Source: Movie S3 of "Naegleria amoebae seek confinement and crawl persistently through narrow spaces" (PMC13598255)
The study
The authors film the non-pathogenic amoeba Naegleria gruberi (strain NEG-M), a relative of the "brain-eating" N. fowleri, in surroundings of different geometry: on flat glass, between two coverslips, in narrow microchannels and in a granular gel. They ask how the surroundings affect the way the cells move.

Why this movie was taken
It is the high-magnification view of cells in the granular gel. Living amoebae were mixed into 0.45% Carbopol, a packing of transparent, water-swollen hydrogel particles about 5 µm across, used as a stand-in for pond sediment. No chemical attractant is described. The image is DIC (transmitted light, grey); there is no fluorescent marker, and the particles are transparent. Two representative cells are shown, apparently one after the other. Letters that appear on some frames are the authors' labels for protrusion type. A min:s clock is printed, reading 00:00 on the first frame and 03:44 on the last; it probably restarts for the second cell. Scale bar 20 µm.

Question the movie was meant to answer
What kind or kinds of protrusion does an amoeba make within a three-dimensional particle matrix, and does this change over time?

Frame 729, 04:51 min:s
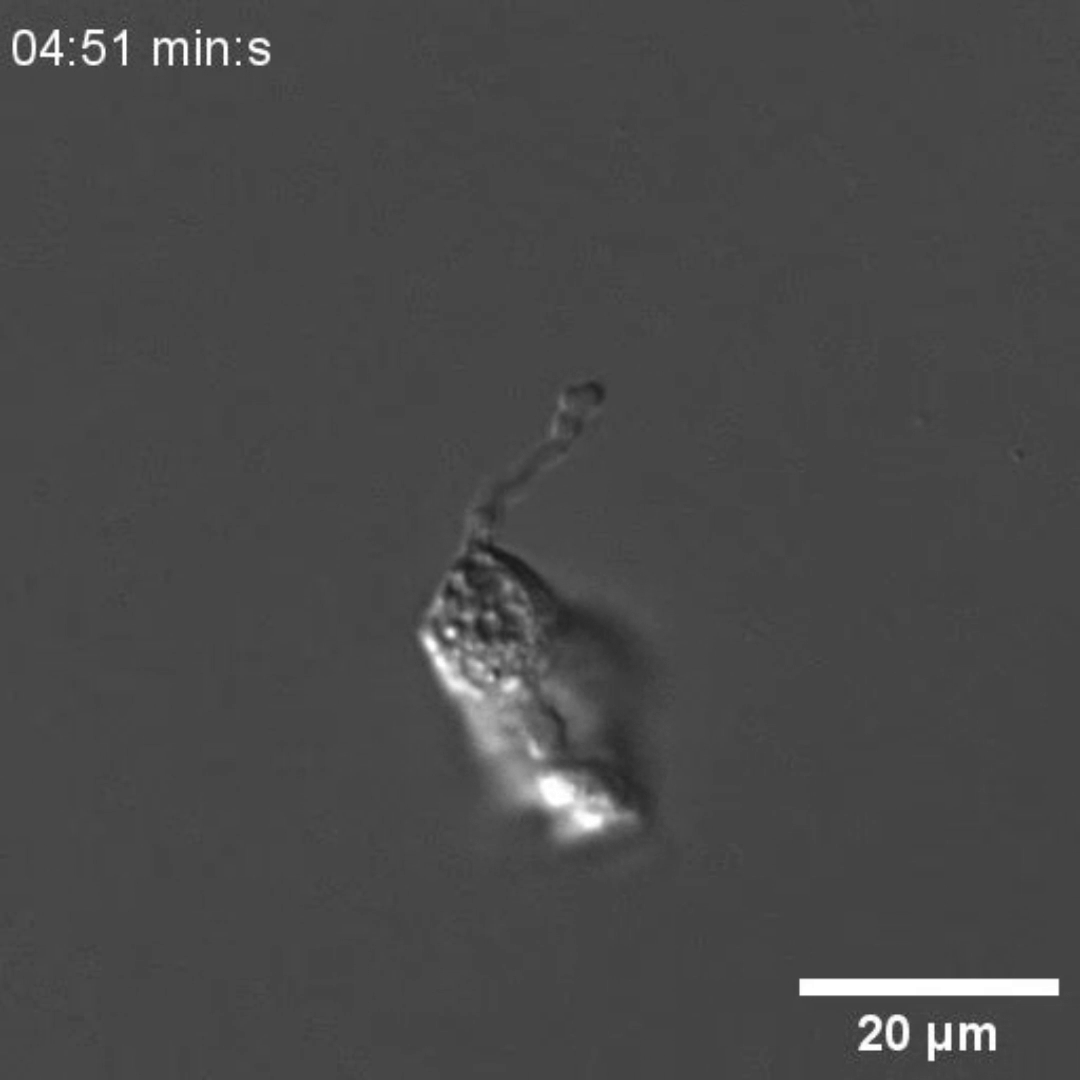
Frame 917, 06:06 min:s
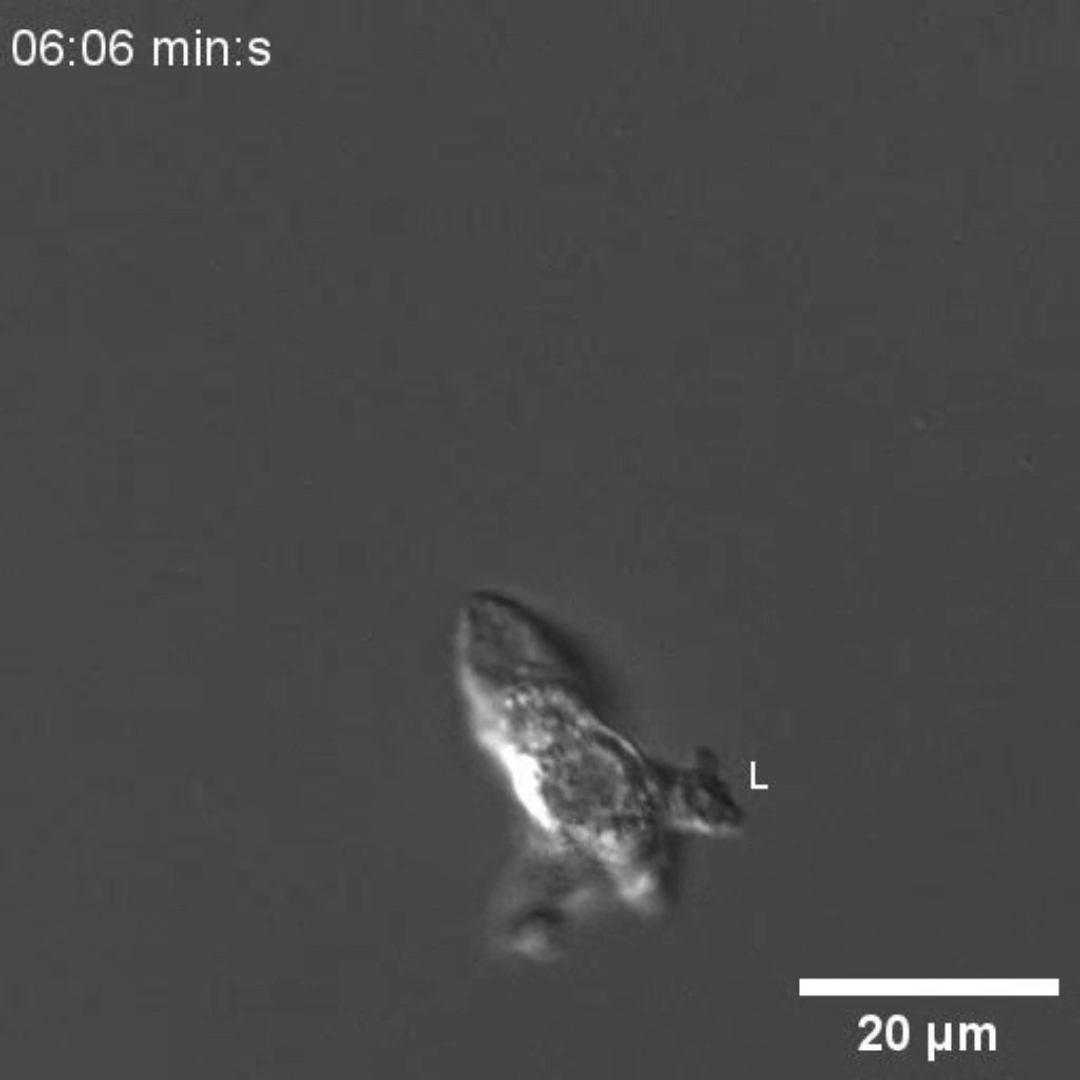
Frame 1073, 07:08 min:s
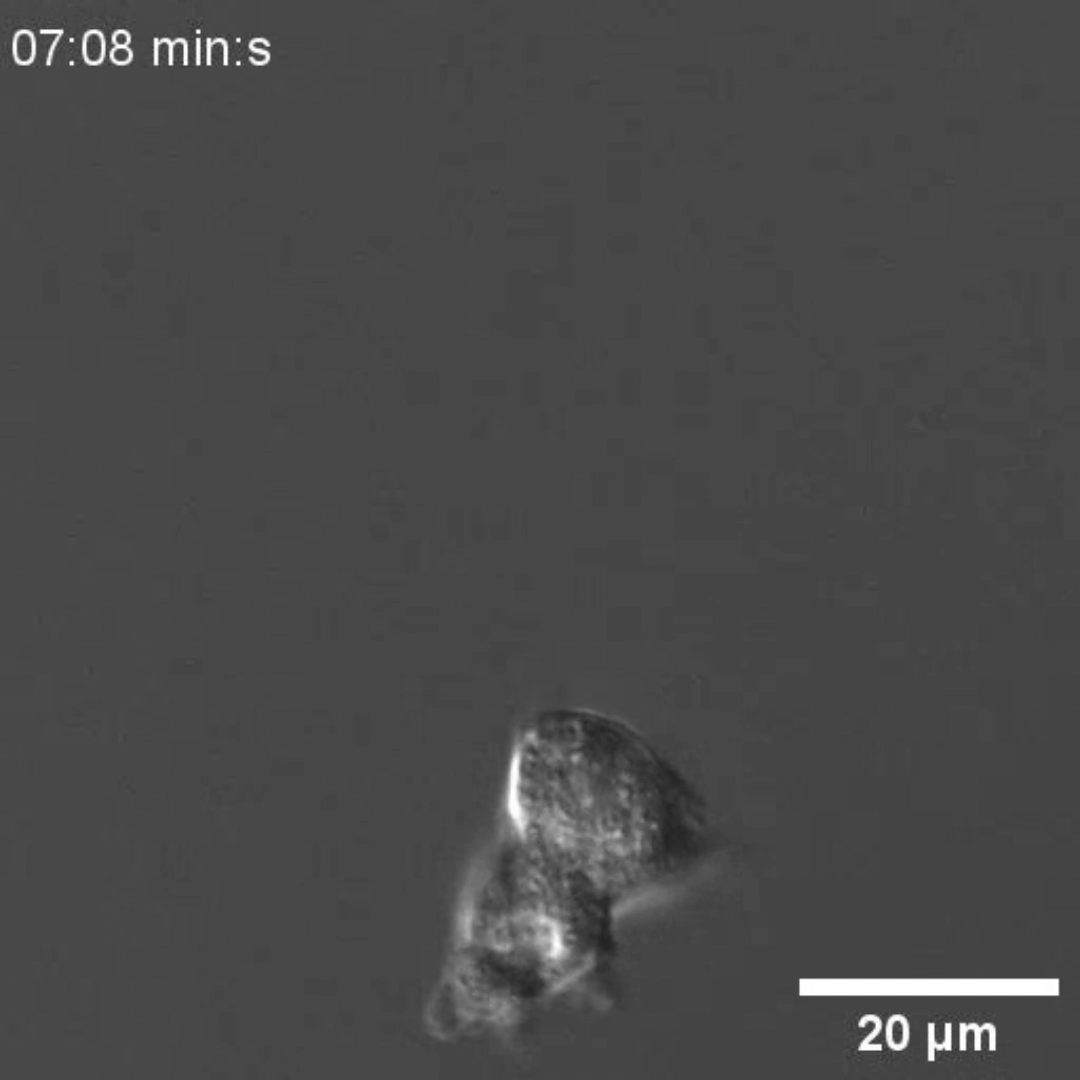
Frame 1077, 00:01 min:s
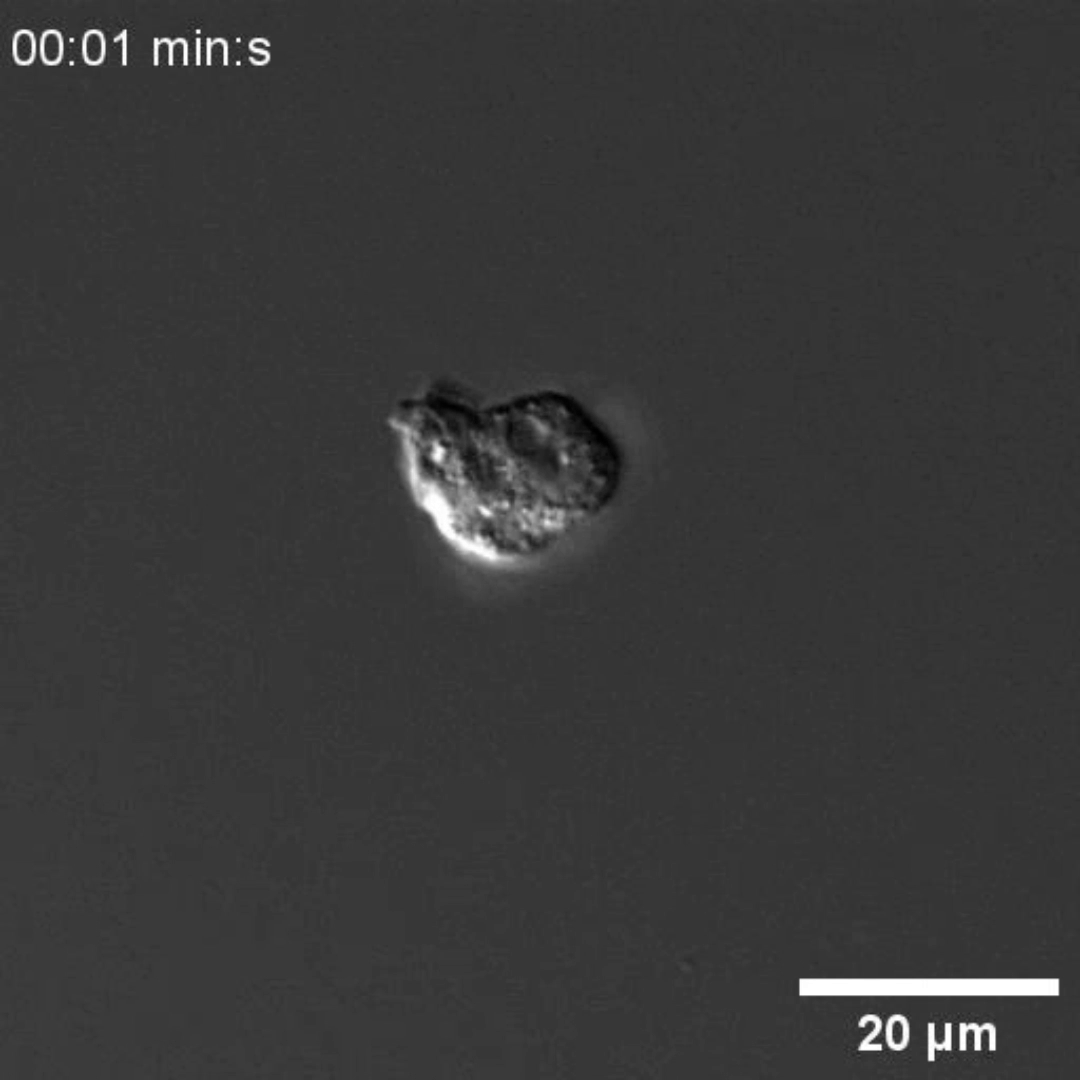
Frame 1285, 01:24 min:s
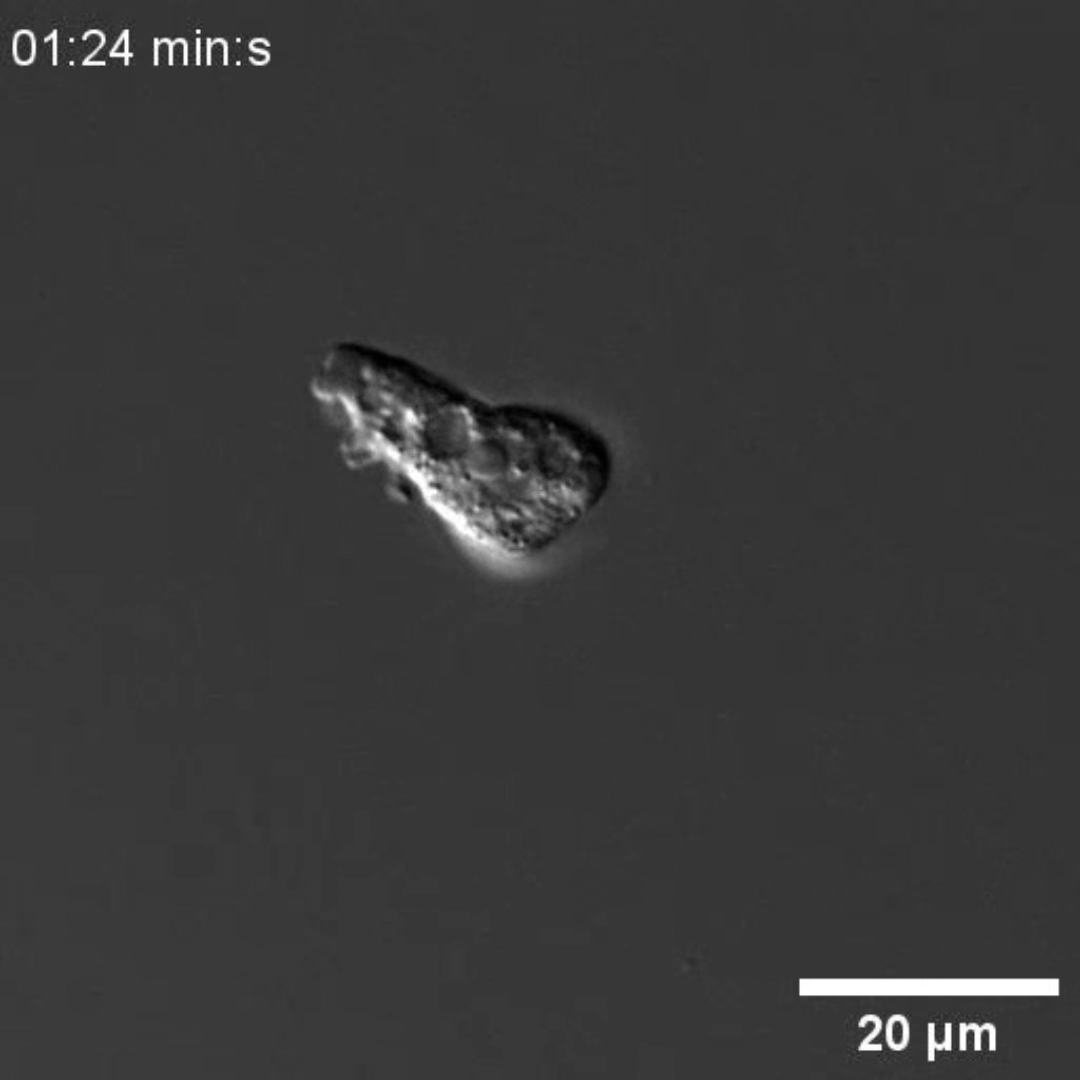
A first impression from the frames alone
The leading bleb refills within seconds and a second clear rim swells beyond it. Seen: between 06:51 and 06:58 the tip swells into a smooth, clear bulge and gains about 4 µm. Granules largely fill it within about 6 s, and another clear rounded rim appears beyond it by about 07:05. Inference: successive blebs may carry the front through a gap, each one becoming part of the body. The front was previously slow and angular, so this cell may add blebbing once it has a committed path through a constriction.

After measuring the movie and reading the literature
Amoeba front swells twice, probably repeated blebbing
In a soft particle gel, the front of one amoeba bulges out about 4 µm, becomes granular within seconds, and then a second clear bulge swells from its tip. This is probably ordinary repeated blebbing, which the authors label at its first step and which a cell on plain glass also shows.

First, what cannot be tested: this cell has no actin marker, the particles are invisible, there is no z-stack, and the clip stops about 4 s after the second bulge appears. Cause and mechanism are therefore inferred.

What is seen is one event in one of two cells. In the last 17 seconds of cell 1, the tip of the lower lobe, which had barely moved for about 12 s, swells into a smooth pocket. Its edge goes from about 2 to 5.7 µm in 6-7 s, creeps to about 6.6 µm, then steps to 8.6 µm in about 2.4 s and stops. The pocket becomes granular while the second rim looks clearer.

One measurement cuts against an easy reading. The lobe as a whole roughly doubles in texture over these frames, although a fixed edge of the upper body shows that the microscope did not refocus. The lobe is therefore probably still rising into focus, and rising texture alone cannot prove that granules flowed in. Focus does not readily explain a rim that moves outward in two steps on several rays, but it remains a rival at about 10%. The second rim is also less sharp than the first and could be a lamellar extension, or a second pulse of the same bleb.

The best reading, about 78%, is repeated blebbing. The authors mark the first bulge B in all five sampled frames from 1033 to 1045. One cell on bare glass in Movie S1D forms and fills at least three tip caps in succession. Movie S2 is too low in magnification to count.

The larger idea, that blebbing starts once a path through a constriction is committed, is not supported. Of four B-labelled events, one lies beyond a waist. The early waist was followed mainly by an angular front, though small rounded caps appear around frames 136-196, so that comparison does not settle it. The glass cell shows that chained caps need no gap.

The paper already states that cells in Carbopol mix blebs and lamellae, and reads actin arcs as remnants of earlier rounds of blebbing. Fig. 4A, of this same cell, could not be opened; Fig. S2 and Fig. S7 were viewed. Consecutive and non-retracting blebs are established in other cells (PMC9337749, PMC5532237). Only the timing of one example is left as new.

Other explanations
1. Existing lobe moving into focus, about 10% as the whole cause, and a likely contributor. For: lobe texture roughly doubles while the microscope focus is steady, and the lobe came up from blur at frames 880-1000. Against: the rim moves outward on several rays in two steps, and bulge 1 starts smooth beside a granular lobe.
2. Lamellar protrusion, about 12%, mainly for rim 2. For: rim 2 is narrow and slightly pointed; the paper reports blebs extending into lamellae. Against: smooth looped rim, 2 µm in about 2.4 s, then a stop.
3. One bleb expanding in pulses. Cannot be separated from two blebs without a cortex marker; bulge 1 itself grows in steps. It is included in the 78% as bleb-type growth.
4. Compression alone, under 2%: refreshes shift apparent onsets but do not make rims that persist over many frames.

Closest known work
Nearest: PMC13598255 (source, opened): same cell, first bulge labelled as a bleb, repeated rounds of blebbing inferred from arcs. What is left as new is only the timing of one two-step example.
PMC9337749 (review, opened): after the cortex re-forms, its contraction can drive retraction 'or the formation of a consecutive bleb'; cites a model in which blebs are more effective in discontinuous confinement by intercalating into gaps. Differs: other cells.
PMC5532237 (opened): blebs used for migration are often not retracted and give sustained forward motion; an F-actin scar is left. Differs: Dictyostelium under agarose.
PMC7007555 (opened): rounded, abrupt blebs leaving dissipating actin scars, favoured by load. Differs: Dictyostelium under uniaxial load.
PMC12139777 (opened): Naegleria can switch between blebs and pseudopods; no gel sequence.
PMC12687775 (preprint of source): seen in search only.

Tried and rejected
Corrected from my first draft: I said the body keeps its focus. Upper-body focus is steady, but the lobe itself gains texture, so texture matching the body is weak evidence for granule filling. I also said no rounded cap followed the early waist; denser frames show small rounded caps.
Automatic front segmentation jumped between cell, label and broken edges; ray profiles replaced it. Row widths failed to isolate the neck, so no waist width is claimed. The kymograph agrees with two steps but crosses the label. Rim gradients vary from frame to frame, and rim 2 (about 4-6) is less sharp than the first rim at 1054 (7-12), which leaves focus or a thin edge open. The Movie S1 clock strip was unreadable; timing there is read from the overview sheet (00:08 at frame 1099, 00:20 at frame 1201).

